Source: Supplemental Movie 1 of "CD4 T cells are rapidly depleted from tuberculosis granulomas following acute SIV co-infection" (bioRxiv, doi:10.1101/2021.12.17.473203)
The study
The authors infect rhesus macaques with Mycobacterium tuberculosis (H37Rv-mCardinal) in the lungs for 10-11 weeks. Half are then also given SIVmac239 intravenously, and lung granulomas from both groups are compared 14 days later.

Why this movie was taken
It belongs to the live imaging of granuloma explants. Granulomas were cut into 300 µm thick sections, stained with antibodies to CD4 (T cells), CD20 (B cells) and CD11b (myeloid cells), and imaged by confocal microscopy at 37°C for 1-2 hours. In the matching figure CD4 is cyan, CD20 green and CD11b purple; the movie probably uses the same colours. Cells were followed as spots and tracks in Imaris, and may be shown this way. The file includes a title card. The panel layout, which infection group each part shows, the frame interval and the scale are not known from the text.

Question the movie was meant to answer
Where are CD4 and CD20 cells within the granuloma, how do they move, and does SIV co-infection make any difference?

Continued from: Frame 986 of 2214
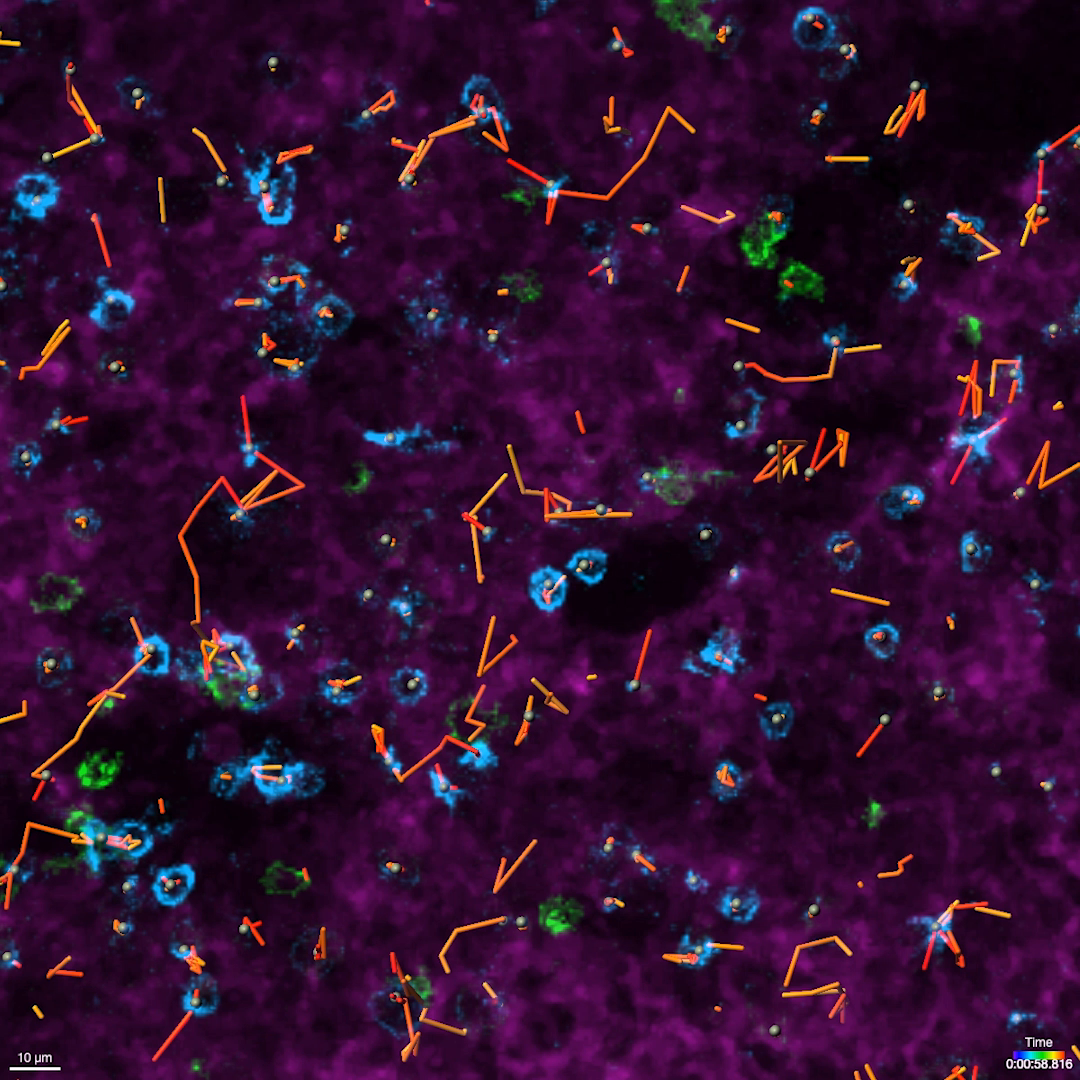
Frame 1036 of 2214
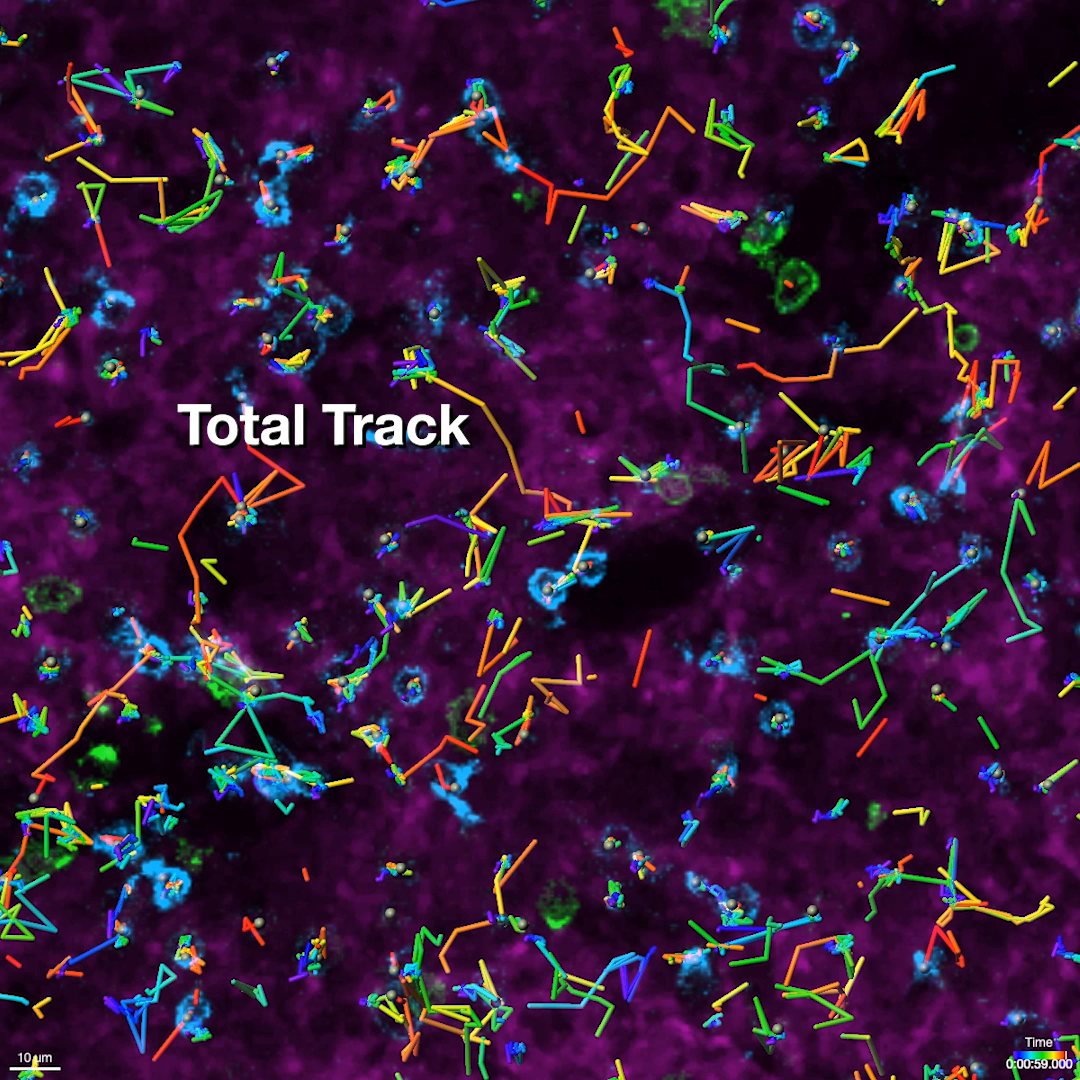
CD4 cells in this SIV-free cuff show both confinement and travel, as their whole recorded paths now reveal. After one last small imaging step the tissue is frozen, so the added tracks are history, not new movement. Several round CD4 cells have early, middle and late positions knotted within about one cell diameter, so they stayed nearly in place. Others travelled: one track above the unstained gap ends in a run of roughly 40 µm, made by a small, irregular CD4 cell at about 6 µm per image. Another path runs about 30 µm early on. No shared direction appears, which favours local searching over strong directed chemotaxis.

The run above the gap begins from a tight knot, which could suggest a held cell being released. That is doubtful, because the knot lay on the membrane of a large, faint, stationary CD4 cell that faded before the small runner appeared there, so the track may join two different cells. My earlier tally of still and mobile cells rested on only the late part of each track, so it understated movement. Many tracks remain brief, probably because cells leave the imaged depth or detection fails.

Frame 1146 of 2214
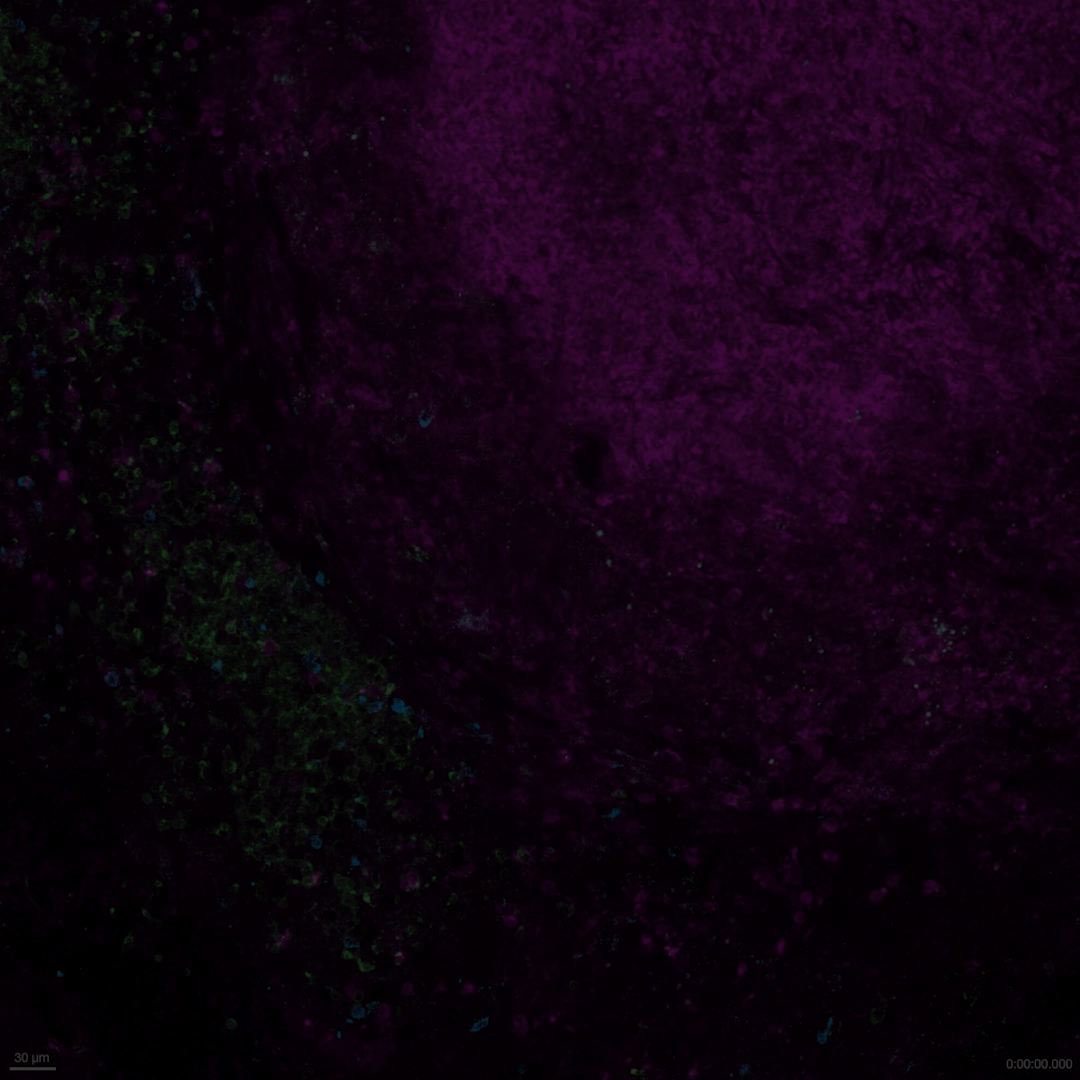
A different granuloma section is now in view at time zero, and it keeps its B-cell tissue while CD4 cells are scarce. CD20 cells still pack a GrALT-like cluster outside the CD11b-rich tissue, but only scattered CD4 cells remain, mostly in or beside that cluster. The presumed cuff, crowded with CD4 cells in the SIV-free section, holds only a few, so its macrophages would have little T-cell contact. The diffuse CD11b area, probably core, is nearly empty of them, as before.

This is probably the co-infected granuloma, though no label says so yet. Loss of CD4 cells with B cells spared would fit SIV's use of CD4 for entry, but reduced recruitment, Nef-driven loss of surface CD4 or variation between granulomas could contribute. The picture is still fading in, which hides faint cells, so the contrast with CD20 is safer than any count. Motility cannot be judged yet.

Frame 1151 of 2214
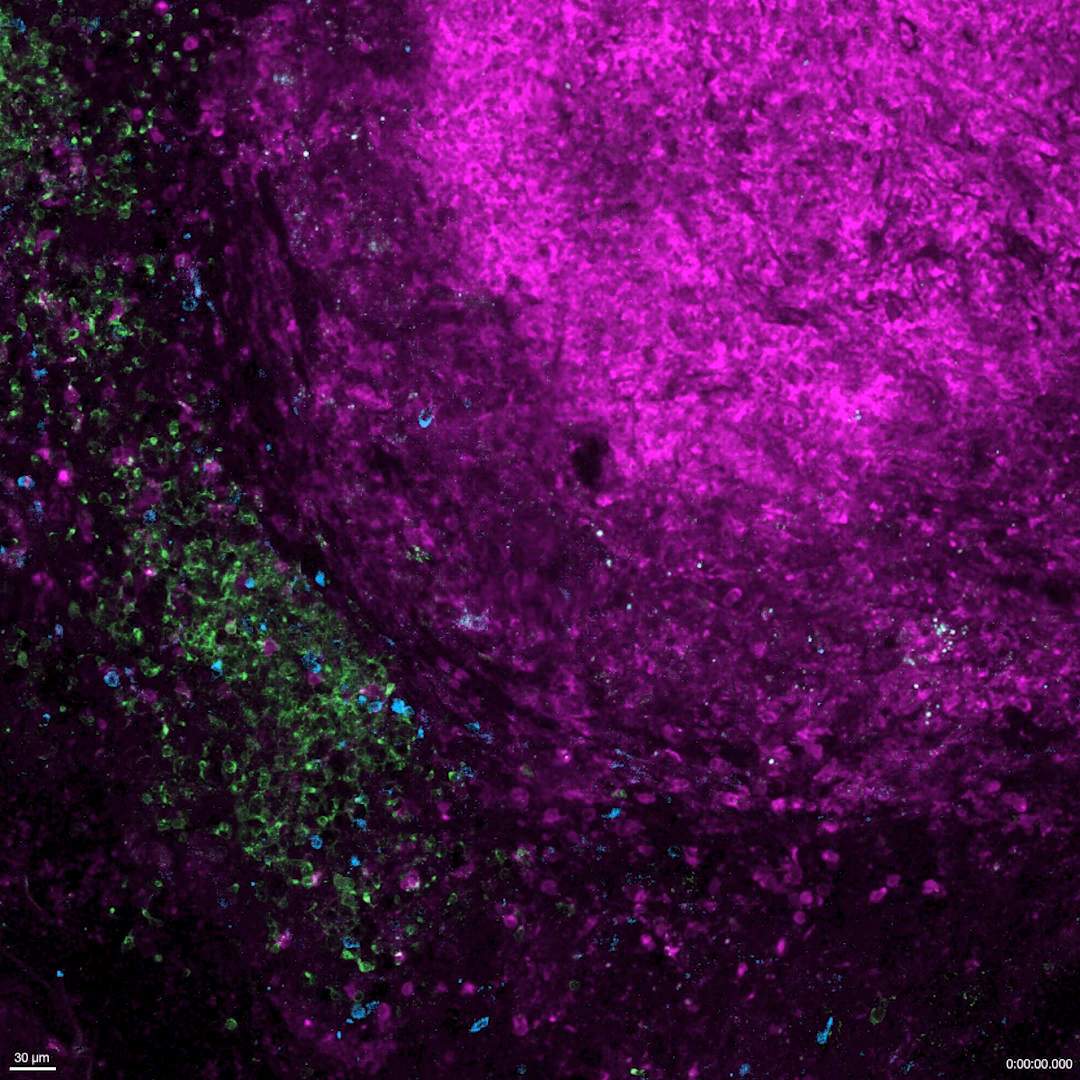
The granuloma is still at time zero and no cell has moved, but at full display brightness the scarcity of CD4 cells holds up, so the fade-in did not create it. CD20 rings fill the GrALT-like cluster, while the few CD4 cells lie mostly among them or along the edge facing the granuloma. Only an occasional CD4 cell, such as one crescent-shaped cell, sits well inside the CD11b tissue. Small specks there appear in more than one channel and are probably autofluorescence or debris, not T cells.

A CD11b-poor band of aligned streaks now shows between the B cells and the myeloid tissue. It may be collagen and fibroblasts, which could hinder entry, so a structural barrier joins depletion as a possible contributor.

The presumed core, which I called diffuse, now shows a fine mesh with some cell outlines, so parts probably hold packed myeloid cells rather than only necrosis. SIV status is still unlabelled.

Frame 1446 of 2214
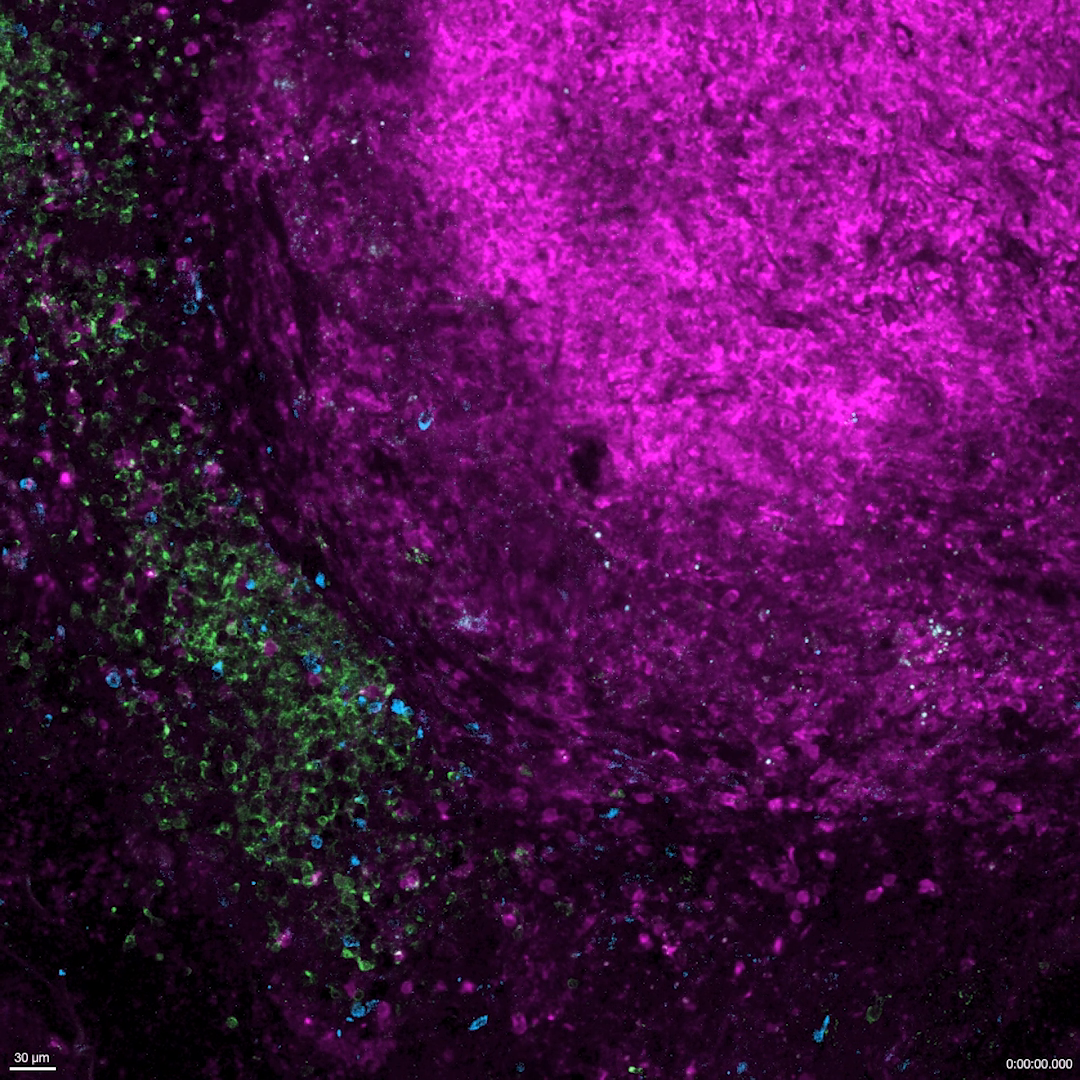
This granuloma's cells have not moved, since the clock still reads zero, but the section is now labelled SIV co-infected. That confirms my guess and makes the scarcity of CD4 cells, beside a well-kept CD20 cluster, consistent with SIV depletion. One section per group cannot exclude differences between granulomas.

The region labels correct me: the named cuff is the darker outer zone of separate, rounded CD11b cells, so the moderately stained tissue I called cuff may be partly an outer core. In that labelled cuff, only a few CD4 cells remain, some elongated. Its unstained space is not necessarily empty, because CD8 T cells, fibroblasts and infected cells that have lost surface CD4 would all be invisible here.

Many surviving CD4 cells sit in the GrALT. CD4 density in B-cell-rich tissue is roughly a third of that in the SIV-free section, but elsewhere it is more than ten times lower, so loss looks least severe among B cells. In macaque mesenteric nodes, effector memory CD4 cells fell by day 14 of SIV while naive numbers held (PMC7746526), so naive cells could account for some survivors. Follicular helper-like cells are a less secure explanation: they carry little CCR5, yet harbour SIV DNA at levels comparable to other memory CD4 cells (PMC5399036). No subset marker is shown, and motility remains unknown.

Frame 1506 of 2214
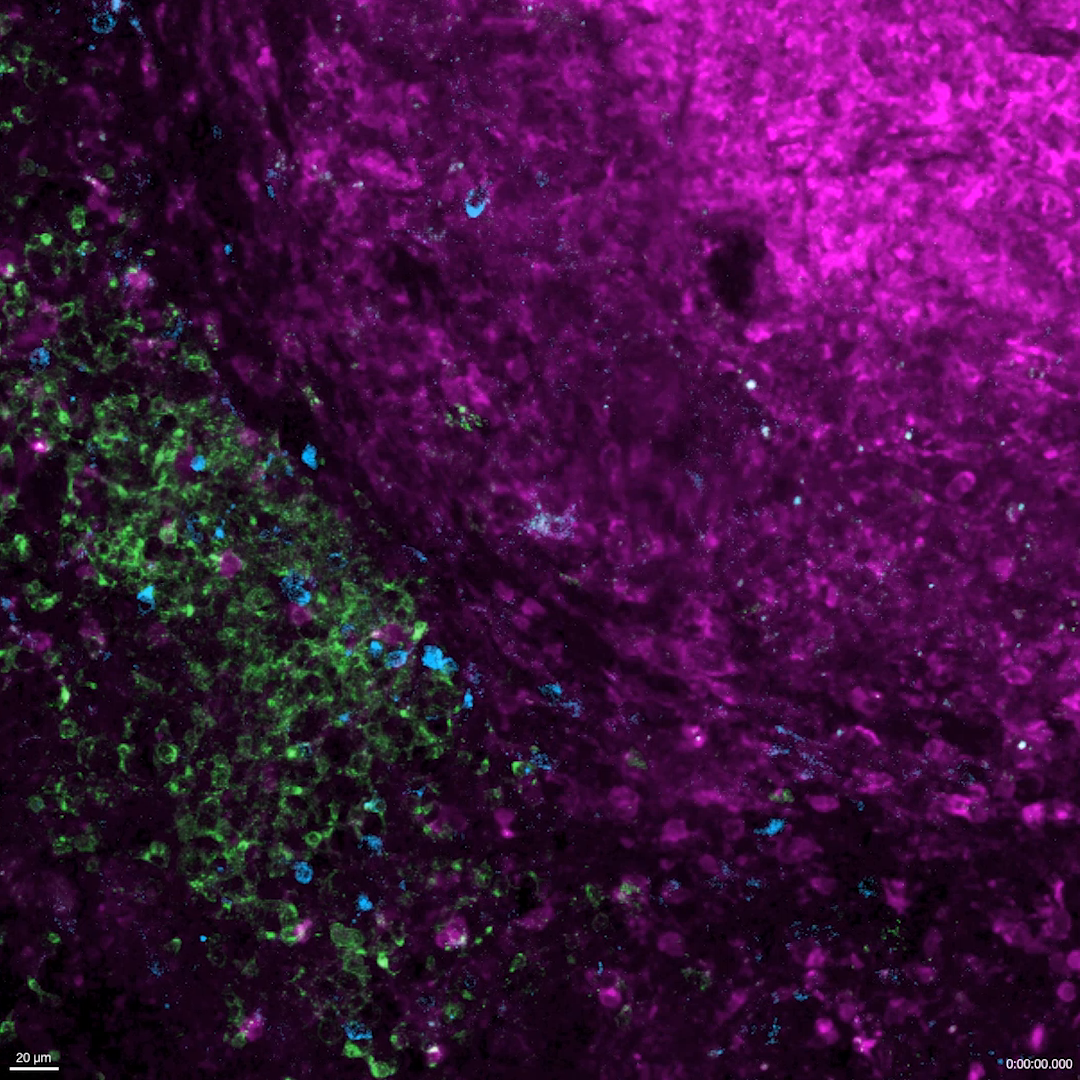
The granuloma is still at time zero, so no cell has moved, but the closer view shows what kind of CD4 signal remains under SIV. Only some surviving CD4 cells have the clean membrane ring common in the SIV-free cuff, among them the crescent-shaped cell alone in the myeloid tissue. Others are filled and irregular, including a small group at the GrALT edge facing the granuloma, and some CD4 signal is only speckled patches, one nearly 20 µm wide.

Filled or speckled staining could come from dying cells or their fragments, macrophages that carry CD4 or have engulfed debris, or simply membranes cut at a shallow angle; no death marker is used. Neighbouring B cells keep crisp CD20 rings, which argues against general tissue death or poor focus.

Rounded CD11b cells also lie among the B cells and in the cuff, where few have a CD4 cell beside them. Motility remains unknown.

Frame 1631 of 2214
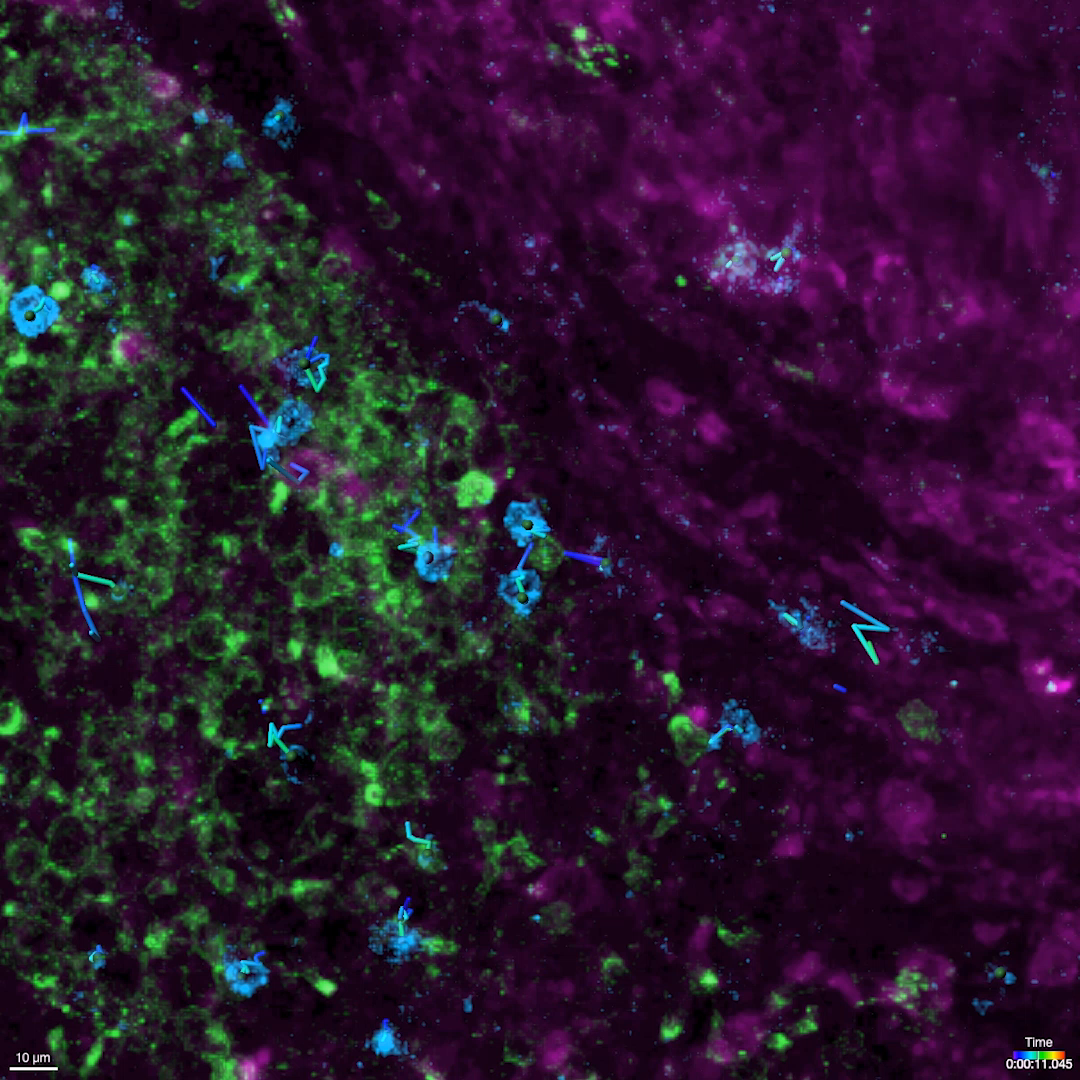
The surviving CD4 cells in the SIV co-infected granuloma are still motile, so co-infection has not immobilised all that remain. Most tracked cells lie in the GrALT or along its edge, with no shared direction. One of the clearest crawls about 17 µm between the B cells in roughly four images, with a tapered, polarised body; a CD4 cell, apparently the same one, is then seen back along that path, as in local searching. No convincing track carries a cell across the streaked band into the myeloid tissue. That band and the large speckled CD4 patch hold still to within about 1 µm, so drift cannot explain the motion.

The filled CD4 cluster at the GrALT edge has opened into two separate ring-stained cells, with a B cell beside them. I had suggested dying cells or macrophages, but overlapping living T cells now fit better. The speckled patch stays fixed and overlaps CD11b, so it is probably a macrophage or debris, and its tracks may not follow T cells.

B cells and rounded CD11b cells in the GrALT also shift, appear and vanish, so motility is not confined to CD4 cells. The clock again advances one unit per image, so 11 is probably an image count, not a time. Sharp zigzags in the cuff without a clear cell may be tracking errors.

